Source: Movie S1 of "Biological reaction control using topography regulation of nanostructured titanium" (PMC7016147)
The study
The authors make titanium surfaces with controlled nanometre-scale texture, either flat or carrying regular lines and grooves (100 nm wide, 200 nm pitch, 10 to 100 nm high). They culture rat bone marrow stromal cells on them and test whether the surface affects cell behaviour. The cells come from the femur of a 4-week-old male SD rat and are used within passage 3.

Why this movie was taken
It is the live-imaging control, with cells on a flat, unpatterned titanium surface of 0.6 nm roughness; a companion movie uses a surface with 100 nm high lines and grooves. The file's own caption gives no condition; the identification comes from the paper's text. Single panel, phase contrast, no fluorescent marker; the blue tint is not explained in the paper. Images were taken every 15 min for 72 h, in growth medium in a chamber with controlled temperature and CO2. No clock is visible in the frames shown. Scale bar, partly cut off at bottom right: 100 µm.

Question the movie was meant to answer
How do the cells move, grow, divide and orient on flat titanium over the culture period?

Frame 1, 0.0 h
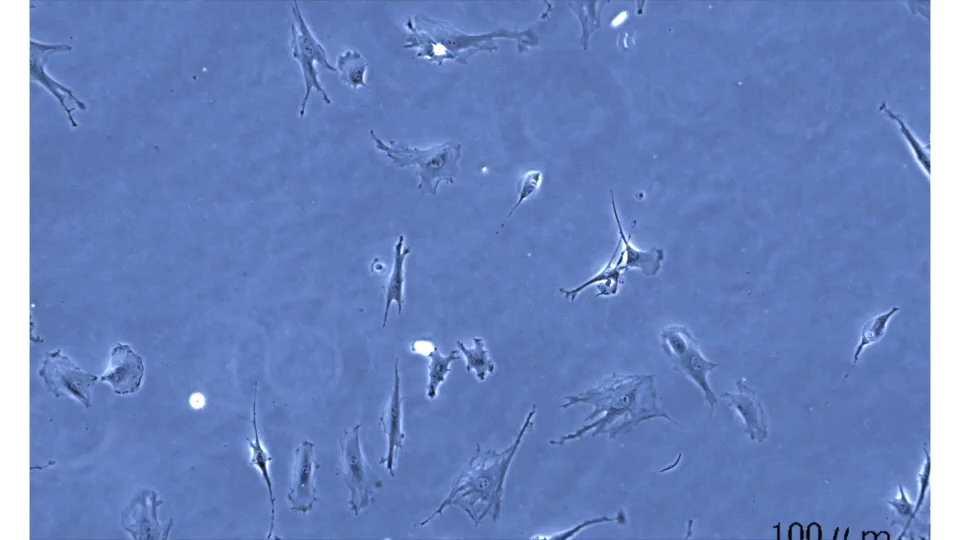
Bone marrow stromal cells are adherent, fibroblast-like cells, a mixed population that in other work includes progenitors of bone, fat and cartilage. They hold a surface through integrins bound to adsorbed serum and matrix proteins. Actin polymerisation pushes out lamellipodia at the front, while actomyosin contraction pulls in the rear. In other cell types, grooves bias where adhesions and actin bundles form and so align the cells. Flat titanium at 0.6 nm roughness should offer no such cue, so this control asks how the cells move, divide and orient by themselves.

The cells are already attached and spread, so the recording starts after initial adhesion. They are sparse, mostly single with wide bare metal between them, leaving room to migrate and proliferate. Their shapes suggest different phases of crawling: some are thin bipolar spindles, while others spread broad, ruffled lamellae or drag long tails, which are probably rear adhesions not yet released. In the close-up, one compact spindle stands thicker than its flat, thin-edged neighbours, whose nuclei show through. The long axes point in varied directions across the field, with no clear common alignment. A few bright, rounded bodies could be mitotic, loosely attached or dying cells; one frame cannot tell which.

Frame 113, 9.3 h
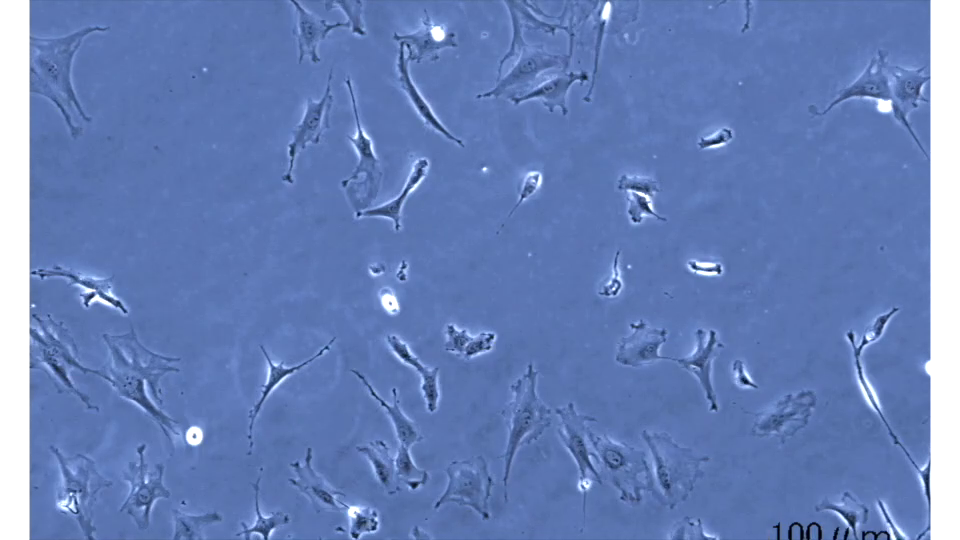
The stromal cells are now both proliferating and migrating, and the field has become visibly more populated, though crawling across its edges adds to that. The clearest divisions are three neighbours below centre. They were flat and spread at 6.2 h, rounded and bright by 7.7 h, and replaced by three pairs of small cells, re-spreading close together, by 9.3 h. In other adherent cells, entry into mitosis weakens focal adhesions and tightens the actomyosin cortex; after cytokinesis, daughters rebuild adhesions and lamellipodia. That probably explains the quick rounding and re-spreading here. The first frame's isolated round cell at lower left also gave way to two small cells by 1.6 h, so it was probably mitotic.

Between divisions, many cells repeatedly extend, retract and reorient, without sharing a direction. Motility is uneven: a teardrop-shaped cell near the centre barely moves, perhaps because it is quiescent or damaged. Long axes remain mixed, consistent with a surface offering no guidance.

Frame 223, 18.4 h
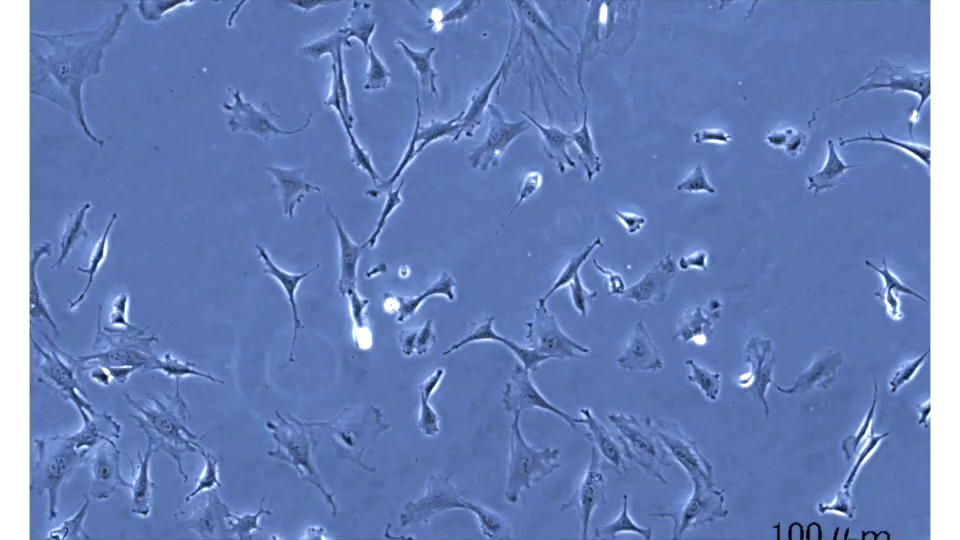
The stromal cells keep dividing and crawling, and the field is more populated, although migration across its edges may contribute. In the close-up, a broad, flat cell at 12.3 h is a bright, round mitotic figure by about 13.5 h, two-lobed at 13.9 h and two spread daughters by 15.3 h. Two flat neighbours do the same, rounding at 12.7 h and 14.4 h and giving pairs within an hour. The rounded phase is therefore short, under about an hour.

The first pair still lies nearly parallel at 18.4 h. The second pair stays linked by a thin bridge until about 16 h, but its cells then point in clearly different directions. Shared birth may therefore align sisters for a while, but crawling can undo it.

Motility differs with form. A slim, thick spindle lengthens, shortens and turns within hours, as expected if its few adhesions turn over quickly. Broad lamellar cells drift more slowly, perhaps held by more adhesions. A small, poorly spread cell, reached by a spreading daughter at about 13.9 h, stays against it to 18.4 h, while the central teardrop cell remains almost stationary.

In the upper centre, cells now touch end to end in chains, but their axes vary and no field-wide orientation emerges.

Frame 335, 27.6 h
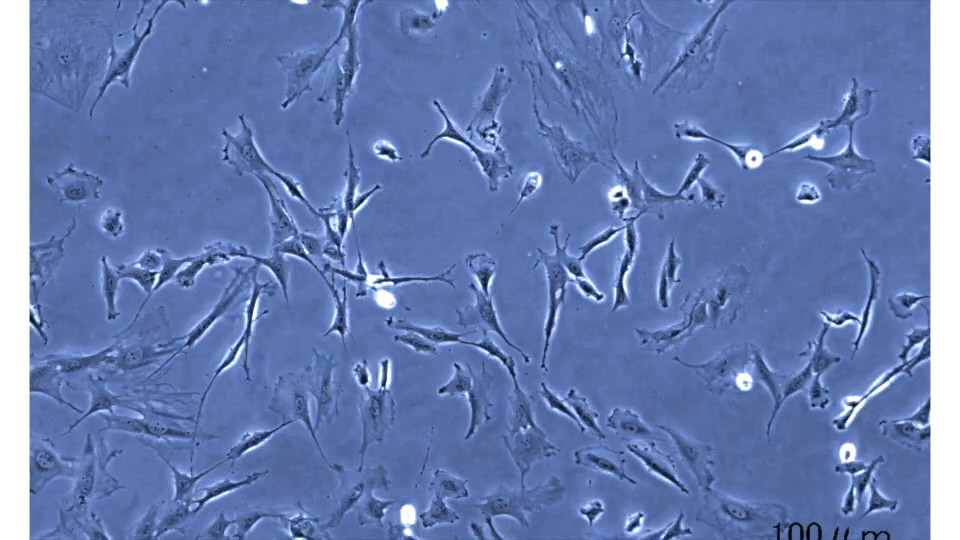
The stromal cells are still proliferating, and more of them now assemble into contacting groups while open metal remains between. In the close-up, a long spindle at 23.0 h rounds up by 24.6 h, leaving a thin strand that is probably a retraction fibre still anchored to the surface. By 26.1 h two spread, elongated cells lie there, most simply its daughters. The bright sphere beside it persists from 21.4 to 27.6 h without dividing, so it is more likely a loosely attached or dying cell than a mitotic one. Near the centre, two rounded cells at 26.1 h are replaced by close pairs at 27.6 h.

Left of centre, elongated cells converge into a branching network, probably as chance encounters during crawling become cell–cell contacts. At lower left, long cells lie roughly parallel, but groups elsewhere point differently. That favours neighbour contact and shared birth over guidance from the metal. The teardrop cell still has not moved.

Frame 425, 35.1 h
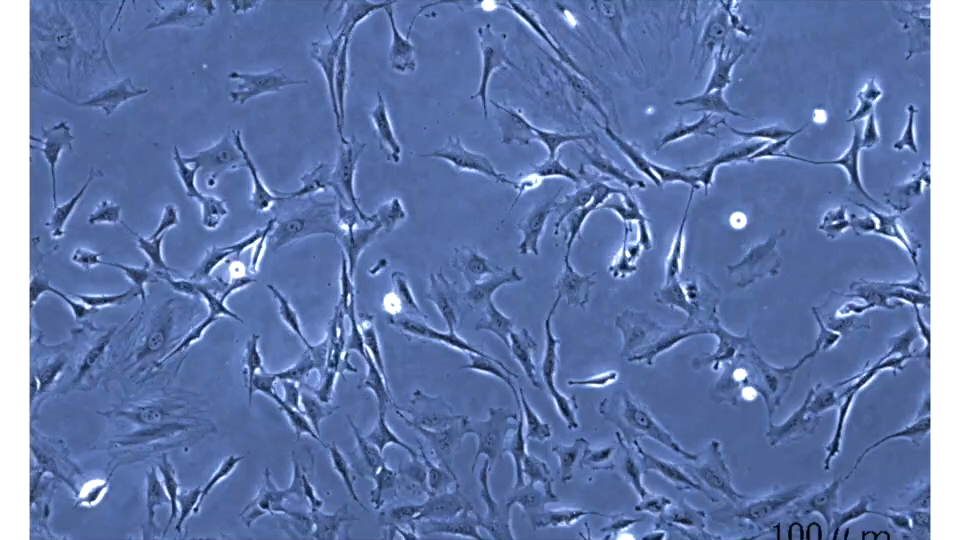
The stromal cells are now dividing often enough to crowd the lower field, though migration across its edges also contributes. Near the left edge, a flat cell rounds up by 28.9 h and gives way to two small cells by 30.1 h, which then move apart. In the close-up, a compact cell at 33.8 h is probably the bright sphere at 35.1 h, perhaps entering mitosis. By contrast, two spheres over the flat cells below stay round from 30.1 to 35.1 h, so they are more likely loosely attached or dying.

Contacts remain temporary. The branching network left of centre loses arms and is rebuilt, while cells at upper right link end to end into a long arc. Others lengthen beside a broad, striated cell at top centre, whose striations are probably stress fibres. Neighbours may therefore provide local guidance, but axes still differ between groups. The teardrop cell stays put until two crawling neighbours touch it at about 34.8 h, and by 35.1 h its body is rounding and its tail bends. Because others crawl freely over the metal around it, its immobility probably belongs to the cell, not to the surface.

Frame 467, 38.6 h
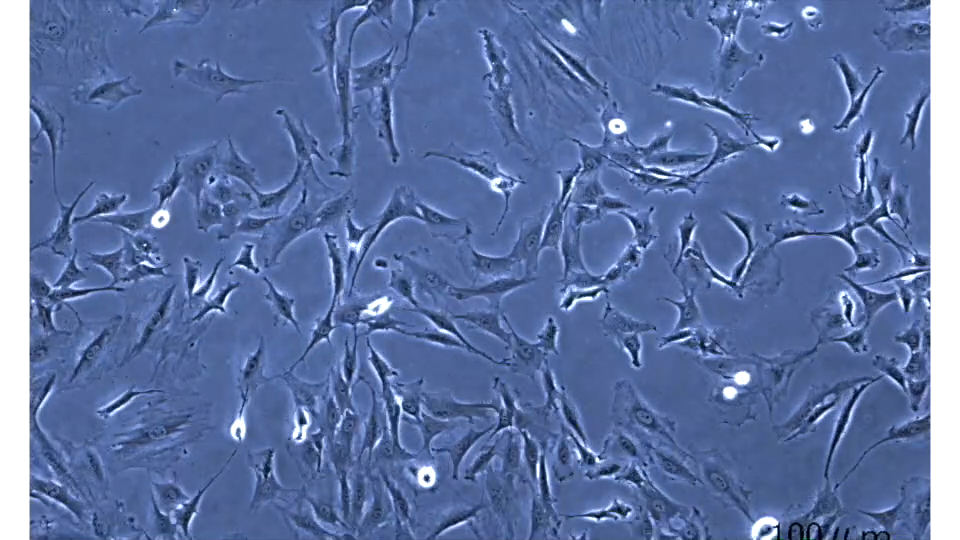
The stromal cells are still dividing while their multicellular bundles come apart and re-form. On open metal right of centre, a bright sphere at 35.1 h gives way to small cells by 35.7 h; two elongated cells then separate, most simply its daughters. At lower left, two slim cells have rounded up by 38.6 h, one now a bright, elongated body, perhaps in cytokinesis. The two spheres over flat cells remain unchanged, strengthening the loosely attached or dying reading.

The teardrop cell loses its independence. After contact its body is a bright ball by 35.4 h, and from about 36 h it sits on the end of one elongated crawler and shifts with it. It shows no protrusion clearly its own, so it has probably detached and may be dying. Its earlier immobility then looks more like damage than firm anchorage.

Left of centre, the vertical cord loosens: its lower cells fan into the crowd, leaving a thin process by 37.4 h that no longer bridges the gap by 38.6 h. Probably, traction from cells crawling apart stretches the contact until an adhesion gives way. Fanned cells remain roughly parallel, whereas others right of centre curve into a ring around bare metal. Such different local arrangements favour contact and crowding over a common surface cue.

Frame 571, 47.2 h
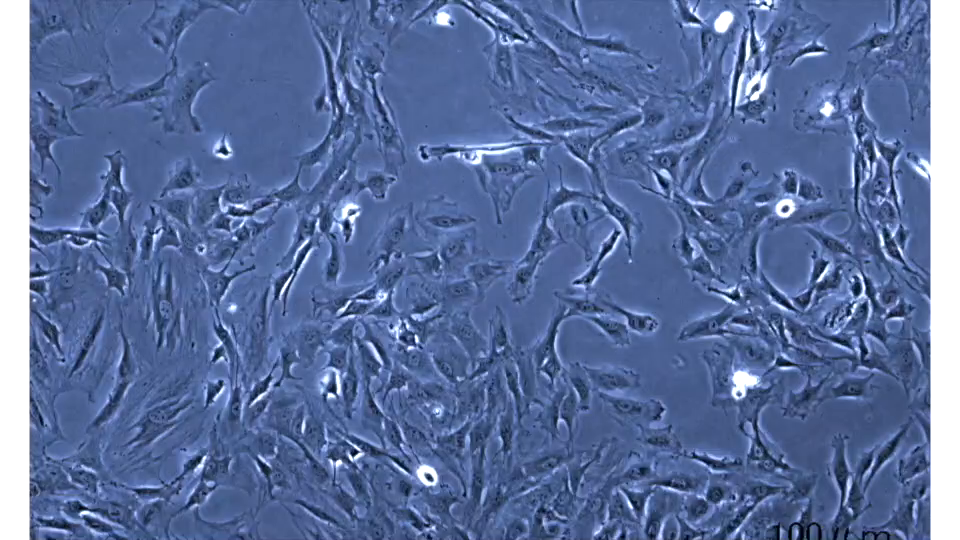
The stromal cells are closing their gaps by dividing and crawling, so the lower field approaches a continuous layer while bare metal persists above. In the close-up, several bright, rounded cells, one two-lobed, surround the gap at 40.0 h; by 41.5 h small, spreading cells replace most, as expected after cytokinesis. Slim cells lie end to end across the gap from about 40.3 h, their file shortening and extending again, and neighbours fill much of the gap by 47.2 h.

The former teardrop cell, now a compact bright body, is carried nearly a cell length from its old site by 43.6 h and never re-spreads. Bone marrow stromal cells can engulf dying cells in other work (PMC10349065); phase contrast cannot tell whether this body is inside its carrier or stuck on top. The two spheres at right gain a third body by 40.5 h and become a ragged clump, also favouring dying cells.

Broad cells with probable stress fibres stay put at left, as narrower ones pack around them. Parallel groups run diagonally at top centre and near-vertically at far right, so alignment remains local, probably set by contact and crowding.

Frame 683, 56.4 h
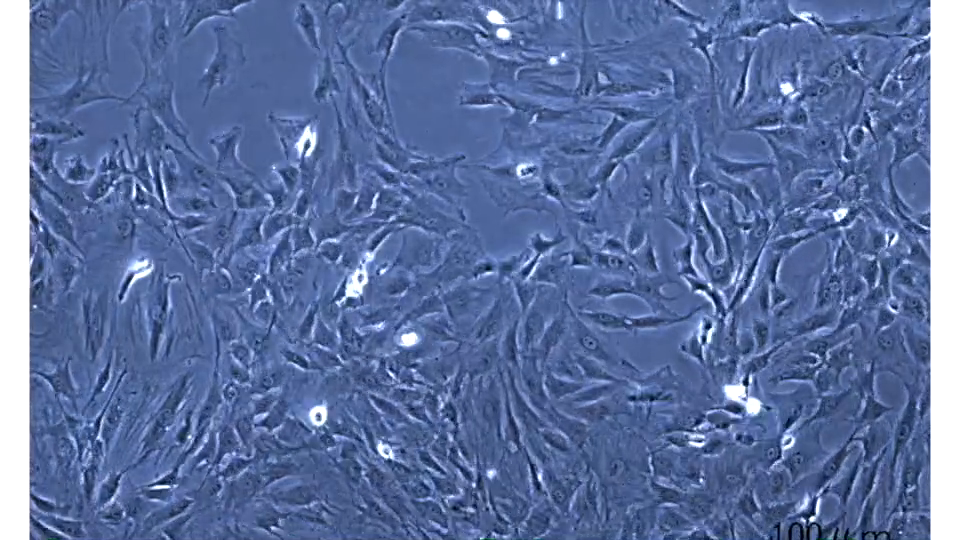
The stromal cells have gone from filling gaps to forming a nearly continuous layer, and they still divide where they are crowded. In the close-up, several separate cells among flat neighbours are round and bright at 54.9 h, and by 56.4 h most have given way to small, flattening cells. This brief rounding fits mitosis, so contact has not visibly stopped proliferation here. The ragged clump nearby changes shape but never resolves into spread daughters, and the compact body left by the teardrop cell also stays rounded among spread neighbours; both still favour dying or loosely attached cells.

The gaps close unevenly. The one at lower right shrinks to about a tenth of its area, the upper-left one about halves, and the upper-centre one changes little. The two upper patches have smooth concave borders formed by stretched cells, probably because actomyosin tension pulls between their anchored ends.

Neighbours lie in parallel groups: cells fan almost vertically at lower centre, run diagonally at lower left and lie closer to horizontal at upper right. Crowded elongated cells in other cultures also align by contact. Here, though, shared direction still fades within about one cell length, no farther than when the cells were sparse, and the flat metal shows no sign of imposing a common axis.

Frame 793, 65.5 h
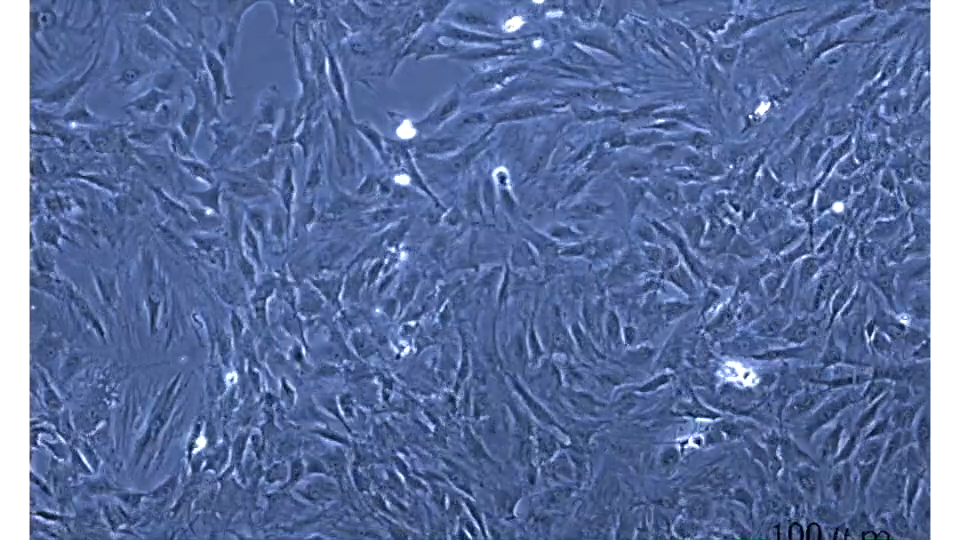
The stromal cells have nearly completed their layer, with gap closure running at different speeds. In the close-up, neighbours extend into the small bare patch enclosed by long cell chains and largely cover it by 59.5 h. The two upper gaps, much larger to begin with, lose about two-thirds of their area but remain partly open at 65.5 h; their size, tension along their concave borders or fewer cells nearby could each explain the delay.

Division clearly continues in the dense layer. At lower left, about five neighbouring cells round up between 63.8 and 65.1 h; several become two-lobed and give way to pairs of dark, narrow cells that flatten back into the layer by 65.5 h. Each rounding lasts under an hour. The ragged clump and the former teardrop body persist throughout, as does a small sphere at right from 62.5 h, so these are more likely dying cells or remnants.

Broad, striated cells at left barely move, suggesting stable adhesions, while slimmer neighbours pack around them. Cells form a sweeping arc at upper right, stand near-vertical at centre and are mixed at far right. Neighbours now share a direction over about a cell length, farther than at 56.4 h, yet without a common axis. Crowding has probably enlarged local alignment, consistent with flat metal giving no directional cue.

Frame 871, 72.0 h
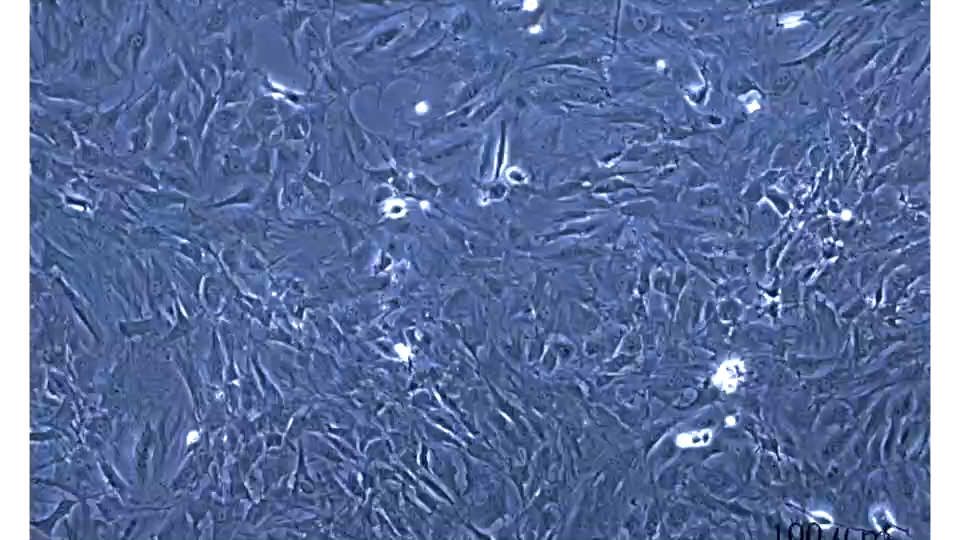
The stromal cells have almost sealed the layer, but it is still being remodelled. Neighbours advance over the two upper gaps until only small remnants remain at 72.0 h, so whatever slowed their closure did not prevent it.

Division continues at high density. In the close-up a cell rounds up at about 69.4 h, is two-lobed at 69.8 h and has flattened back by 70.4 h; left of centre two more round up at 70.4 and 70.7 h, become two-lobed and vanish into the layer by 71.4 h. The ragged clump and the former teardrop body persist without spreading, favouring dying or loosely attached cells; one of the bright bodies below the clump disappears by 71.1 h.

Crowding does not lock cells in place. The near-vertical group at and right of centre gives way to flatter, mixed cells, and the distance over which neighbours share a direction shortens again by 72.0 h. The striated cells at left lose prominence, perhaps by reorganising stress fibres or being overgrown. At right, cells become narrower and bright-edged from about 70 h, probably through local retraction.

Diagonal alignment persists at lower centre, but no field-wide axis has emerged. On flat titanium, these cells proliferate to near confluence with only local, changeable order, best explained by neighbour contact.

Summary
Bone marrow stromal cells cover flat titanium by coupling crawling to division. In other adherent cells, integrin adhesions, actin-driven protrusion and actomyosin contraction power this crawling; at mitotic entry cells take focal adhesions apart and round up, leaving retraction fibres (PMC9106588). At 0.0 h the cells are sparse, spread and variously oriented, covering about a fifth of the metal. By 9.3 h three neighbours have rounded and been replaced by pairs of small cells. Similar rounding, each lasting about an hour or less, recurs to the end, including about five neighbouring cells in the dense layer at 63.8–65.5 h. Migration across the field edges probably adds cells too. From 18.4 to 38.6 h the cells form chains, cords and rings that come apart and re-form, so contacts are temporary. Cells cover about 70% of the metal at 35.1 h and over 90% at 56.4 h, when the remaining upper gaps have smooth concave borders, probably under tension. These gaps nearly close by 72.0 h. Neighbours lie parallel only over about a cell length or less; this range lengthens at about 65 h and shortens again by 72.0 h, which fits local guidance by neighbours.

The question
The movie answers the question clearly in qualitative terms, but only partly overall. On flat titanium the cells crawl without a shared direction, divide repeatedly and fill the field almost to confluence (0.0, 18.4, 38.6, 56.4 and 72.0 h). The clearest divisions fall at 7–9 h, 12.3–15.3 h and 63.8–65.5 h. Orientation is mixed at 0.0 h and only locally ordered later; on a scale from 0 (random) to 1 (all parallel), image-based orientation order across the field stays at or below about 0.2. In the companion movie the same measure rises to about 0.7 at 27.6 h and is still about 0.5 at 72.0 h, with most cells along one axis, so the absence of a common axis here is a real difference between the two fields. Groove direction is not shown in that movie, and one field of each surface does not replace replicates. Cell tracks, cycle times and cell numbers were not measured, and immigration confounds growth.

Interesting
First, the central teardrop cell stays fixed for almost 35 h while others crawl past. Two neighbours then touch it, it becomes a compact bright body, and one crawler carries it nearly a cell length; it stays rounded to 72.0 h and never divides or spreads. It was probably damaged or dying, and stromal cells can take up dying cells in other work (PMC10349065), but uptake cannot be told from sticking here. Annexin V, a membrane dye and confocal sections would decide. Broad striated cells at left also stay put but remain spread, so stable adhesions are likelier there; paxillin and senescence stains would test this.

Second, parallel groups form, enlarge late and then partly disperse without a groove cue. One sister pair is still nearly parallel at 18.4 h while another has diverged, so shared birth is at most a partial cause alongside crowding. I am fairly confident of the local order, less of its origin. Lineage tracing and division-blocked cultures at matched density would separate the two.

Third, the upper gaps with concave borders outlast the patch enclosed by cell chains, which is largely covered by 59.5 h. Border tension may oppose spreading, but these gaps were also much larger and may have had fewer cells nearby. Traction mapping on soft substrates, myosin inhibition and gaps of controlled size would test this.

